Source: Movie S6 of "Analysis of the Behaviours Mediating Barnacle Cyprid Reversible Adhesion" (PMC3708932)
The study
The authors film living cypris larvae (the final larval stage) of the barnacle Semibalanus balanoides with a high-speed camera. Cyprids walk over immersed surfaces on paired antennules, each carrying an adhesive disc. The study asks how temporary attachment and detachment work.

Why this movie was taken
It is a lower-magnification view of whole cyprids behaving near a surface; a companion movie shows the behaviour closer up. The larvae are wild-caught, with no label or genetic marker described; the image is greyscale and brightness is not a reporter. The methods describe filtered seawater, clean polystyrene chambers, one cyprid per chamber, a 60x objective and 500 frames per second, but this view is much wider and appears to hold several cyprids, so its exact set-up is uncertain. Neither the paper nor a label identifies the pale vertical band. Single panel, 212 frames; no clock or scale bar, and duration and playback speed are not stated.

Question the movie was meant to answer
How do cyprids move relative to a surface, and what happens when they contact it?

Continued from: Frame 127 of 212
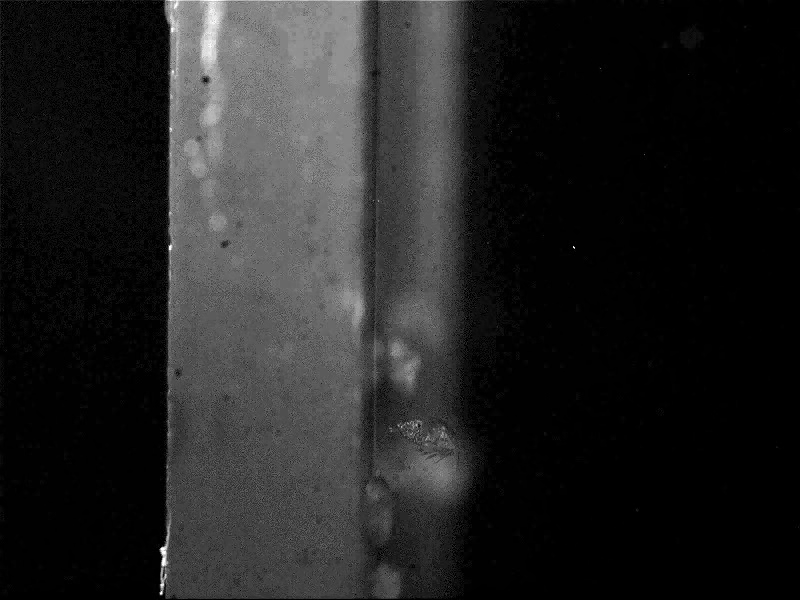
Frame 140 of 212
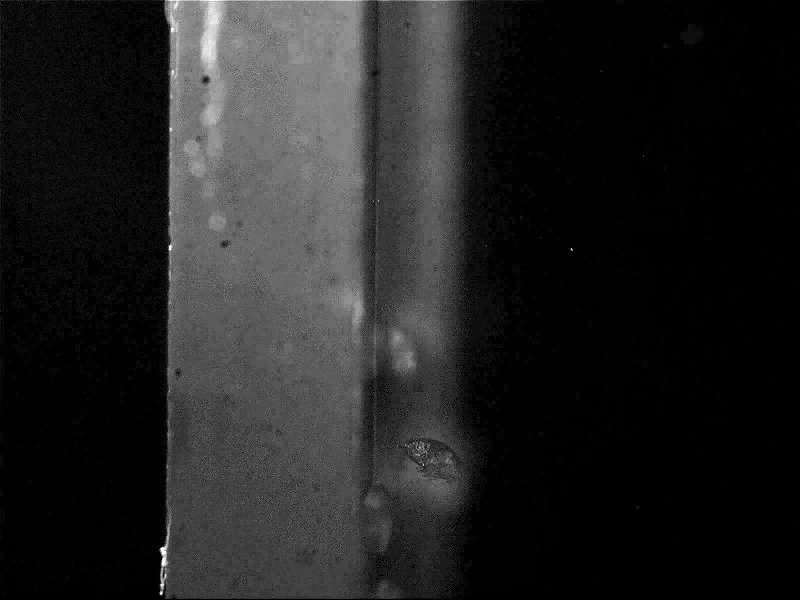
The cyprid stays adrift and folds its thoracic limbs away, so it has shifted from a paused recovery posture toward a closed one rather than making another thrust. The comb of fine processes beneath the rear gradually shortens until only a few tips remain, while the carapace takes on a fuller, smoother spindle outline. Drawing the limbs in and bringing the valves together would do this, though some rolling could also hide them. The body slips about a quarter of a length toward its neighbours, and the front retreats by roughly a sixth, at much the same slow pace as before. Steady movement through the folding favours passive sinking or flow over recoil, and argues against an antennular tether.

Both neighbours slip the same way, but less. The defocused larva beyond the cyprid's front instead loses its side lobe and shifts slightly the opposite way, so it is probably moving by itself, perhaps with a limb stroke; its limbs aren't resolved.

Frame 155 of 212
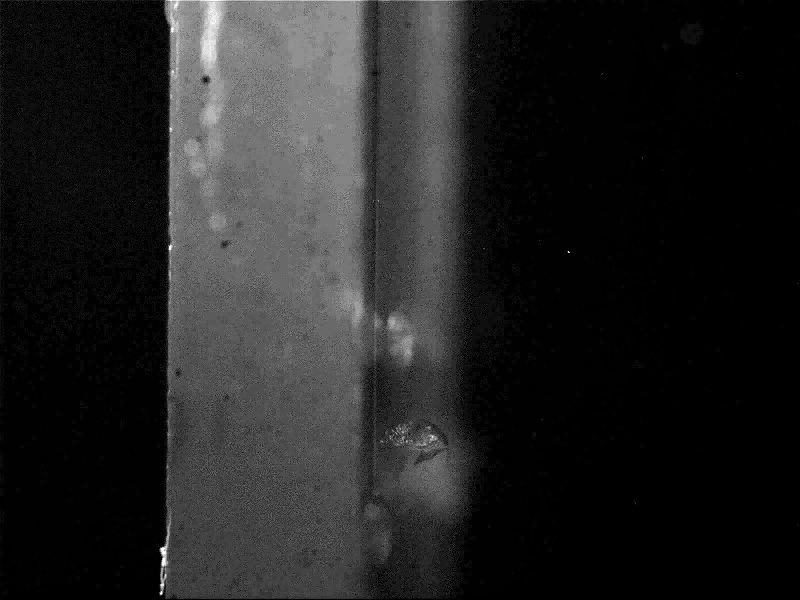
The cyprid drives itself back to the surface with a power stroke, so the folding I took for a shift to a closed posture was probably the end of a slow recovery, holding the limbs ready for thrust. The thoracic limbs snap from beneath the carapace into a trailing bundle, and the front end advances nearly half a body length to the margin, also moving away from the neighbours. A fine tip reaches the margin and stays there during the short pause, perhaps an antennule making contact.

The next recovery again fails to show a firm hold. As the limbs bend down and swing forward, the front slips outward by roughly an eighth of a length and toward the neighbours, while the rear swings the other way. Turning about the mid-body fits recoil better than an anchored front.

The neighbours keep slipping backward throughout, consistent with continued sinking or flow. The defocused larva jumps the opposite way mostly before the cyprid's main thrust, supporting independent swimming.

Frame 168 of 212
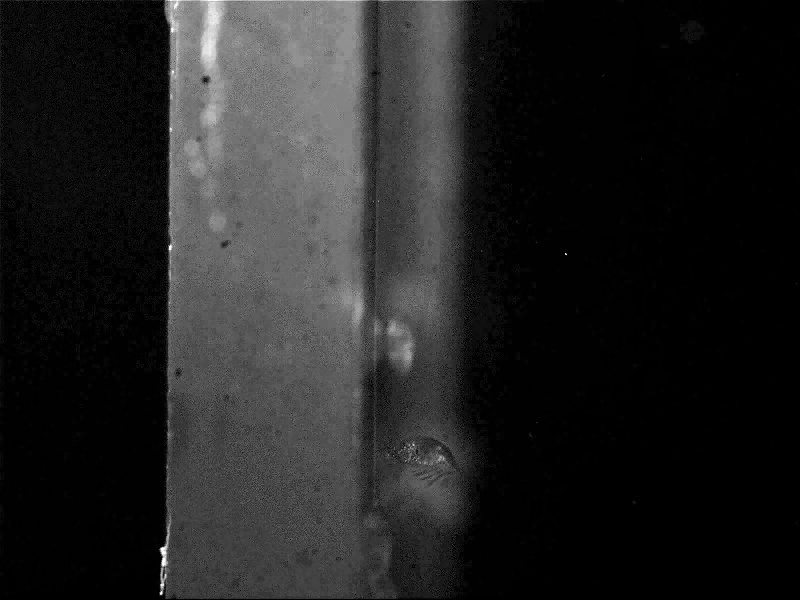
The cyprid finishes this recovery with its thoracic limbs opened and held, and two movements now come apart. The limbs first separate from a bundle into a comb of about five or six fine processes beneath the rear, roughly what six limb pairs would look like side-on. The front slips slightly outward mainly in that phase, then almost stops once the limbs are set, as recoil should. The whole body, however, keeps sliding toward its neighbours at a nearly steady pace, about a quarter of a length, with no power stroke. That fits passive sinking on spread, drag-producing setae, and again shows that no antennule fixes the larva in place.

The nearest neighbour slips the same way, and the defocused larva beyond the cyprid's front now does too, though less. The open-water speck hardly moves, which favours sinking over uniform flow, without excluding local flow. A haze growing beyond that larva is probably another cyprid out of focus.

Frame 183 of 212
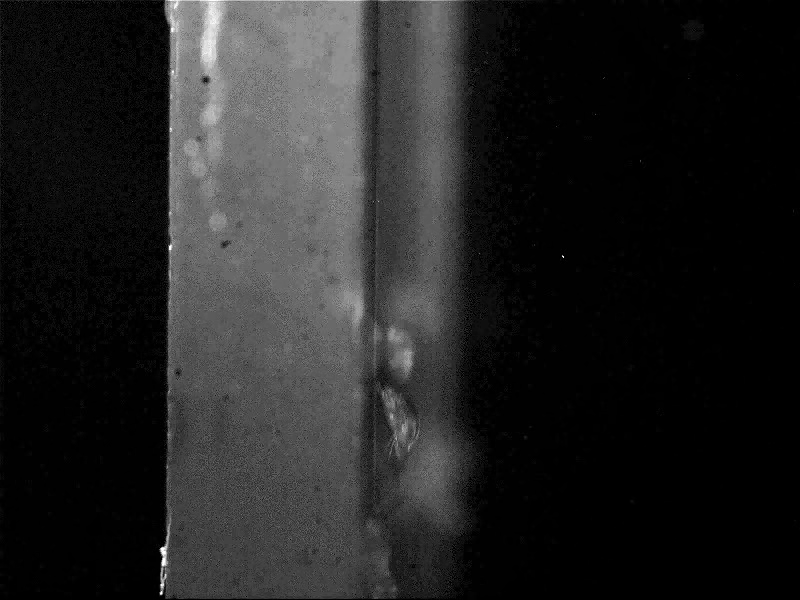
The cyprid stops drifting and swims along the surface, away from its neighbours, its front covering about a body length in the longest single run since first contact. The comb of thoracic limbs tucks under the rear, then snaps into a trailing bundle. The stroke first tilts the body; only then does the front reach the margin.

Earlier strokes ended in a near stop. Here the advance comes in two pulses: the larva slows while the bundle opens and bends toward the underside, then moves fastest just after the limbs close into a tight bundle again, before they splay for recovery. A second, partial stroke therefore probably supplies more thrust than the first. Recovery has yet to produce visible recoil, probably because the body still carries forward momentum.

The axis swings from nearly square to nearly parallel with the margin, leaving the underside facing it. That could suit antennular probing, but the front slides instead of serving as a pivot, so firm adhesion is unlikely. No disc is visible.

The run opposes the slow slip, which the defocused larva ahead still shows. A blurred glow left behind is probably another cyprid.

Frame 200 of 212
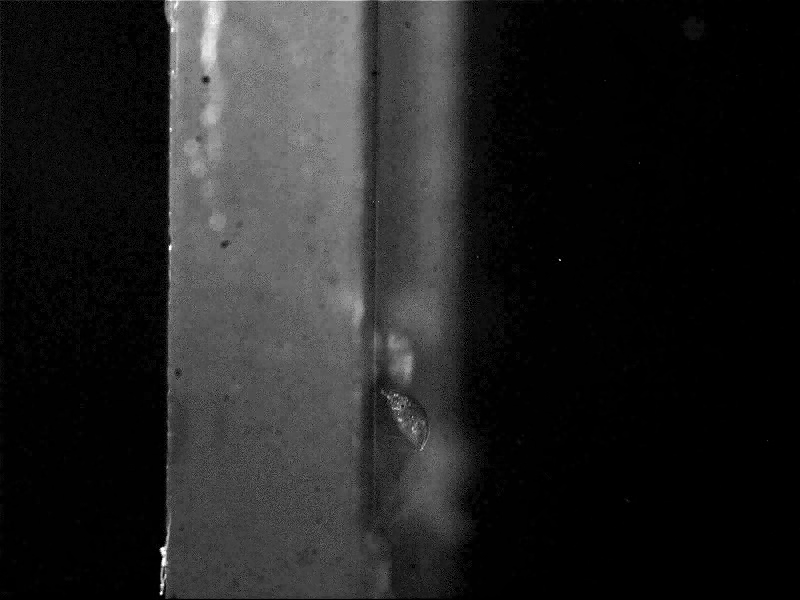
The cyprid ends its run with a quick recovery and then stays close to the surface, in a nearly held posture. Early in the interval the thoracic limbs swing forward and almost disappear from view, leaving faint processes beneath the rear. As they do, the rear swings outward and the body rolls, but the front barely shifts. That could be a pivot about gripping antennules, though forward momentum from the run may simply have cancelled the recoil.

A short, knobbed projection now stands clear of the carapace tip and comes almost to the margin, the most convincing antennule yet. Its adhesive disc still isn't resolved. The small gap then widens steadily as the larva slips backward and its front moves outward, each by about a tenth of a body length. This is slower than earlier drifts and could reflect slack contact or drag near the wall, but not a rigid anchor.

The larva ahead slips back by a similar amount. The open-water speck creeps the same way but covers less than half as far, at the pace it has kept for a long time, so sinking remains a better explanation than a new flow.

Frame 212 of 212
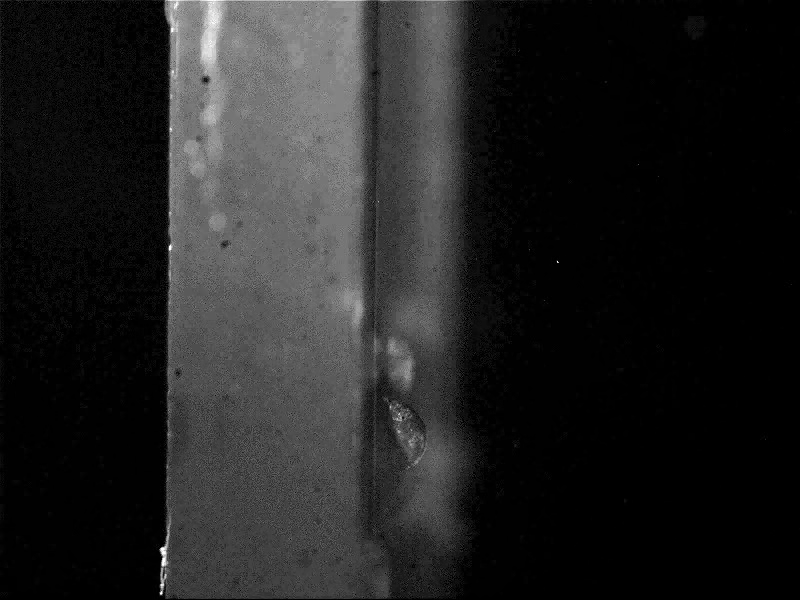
The cyprid ends the movie close to the surface but still slipping, so its extended front projection, probably an antennule, is not anchoring it. The projection stays outstretched just short of the margin while the front slides back by about a tenth of a body length. The rear moves roughly twice as far and swings inward, bringing the body more nearly parallel to the surface.

No power stroke occurs. In the last few frames a faint process appears at the rear, perhaps thoracic limbs re-emerging, which could contribute to this late turn.

The larva ahead slips the same way, a little over half as far as the cyprid's front. The open-water speck moves less again, about as much toward the band as along it. These unequal rates favour passive sinking over uniform flow, though flow confined near the wall remains possible.

Overall, this cyprid met the surface through repeated swimming thrusts, separated by recoil or drift. Brief antennular contacts are plausible, but the movie never establishes secure temporary attachment or walking at this magnification.

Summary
A cyprid swims by sweeping its setose thoracic limbs backward, then recovers by drawing them forward. From other work, antennular discs provide temporary grip once it reaches a surface. Here the main larva swims headfirst to the margin of the pale band, probably the test surface (frames 1–21). It recoils as its limbs recover, while a probable antennule tip stays at the margin (21–30), then thrusts back (30–33). It recoils again (36–41), drifts and returns (41–58), and comes off once more (58–79). After another thrust (79–86) its front stays close to the margin through one limb cycle, sliding slowly along it (86–107), but the next recovery shows more slip (107–112). It then drifts with limbs held spread or folded (112–140), probably sinking, before thrusting back (140–151) and recoiling and drifting again (151–168). A longer, two-pulse run carries its front about a body length along the margin (168–183). It ends close by, a probable antennule extended, still slipping (183–212). Other cyprids approach or pass, and those beside the margin slip backward from the first frames onward. Frame times in seconds are unknown.

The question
The movie answers this partly. It shows clearly that a cyprid can approach headfirst, meet the surface margin and stay near it through repeated limb thrusts, separated by recoil and slow drift (frames 1–21, 26–41, 79–86, 112–155). It can also travel along the margin, by swimming rather than walking (168–183). What contact does is less clear. A probable antennule tip rests at the margin for several frames at a time (23–29, 56–62, 146–151), and the front nearly holds its place in 86–107. That fits brief or weak antennular contact, but the tip always slides or comes away with the next limb movement, so no rigid anchor forms. No adhesive disc or step is resolved here, and overlap in depth leaves contact itself uncertain. The closer companion movie, Movie S7, supports this reading: outstretched antennules meet the wall, stay against it for several frames, then come away still extended as the body retreats, without a step.

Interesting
First, the thoracic limbs recover slowly or pause spread, then snap back, and quick recovery often pushes the body off (36–41, 151–155). Limb timing might therefore help a larva leave a surface without pulling with its antennules. I am fairly sure of the recoil, unsure of its use. Tracking limbs and body at high speed, with discs in view, would test it.

Second, larvae that aren't stroking slip the same way throughout, at different rates, while an open-water speck moves much less (1–79, 112–168, 200–212). Some then regain the lost ground with a stroke. Sinking between strokes, perhaps checked by spread setae, is plausible; slow passive sinking close to glass has been suggested for this species (PMC4875145). Confidence is moderate, since the vertical isn't marked. Rotating the chamber, adding tracer particles and comparing anaesthetised larvae would separate sinking from flow.

Third, several cyprids gather or pass near the margin (58–140). This could reflect attraction to light, chemical cues from other larvae, or simply confinement; confidence is low. Moving the light, and comparing clean surfaces with ones carrying cyprid footprints, using single and grouped larvae, would distinguish these.

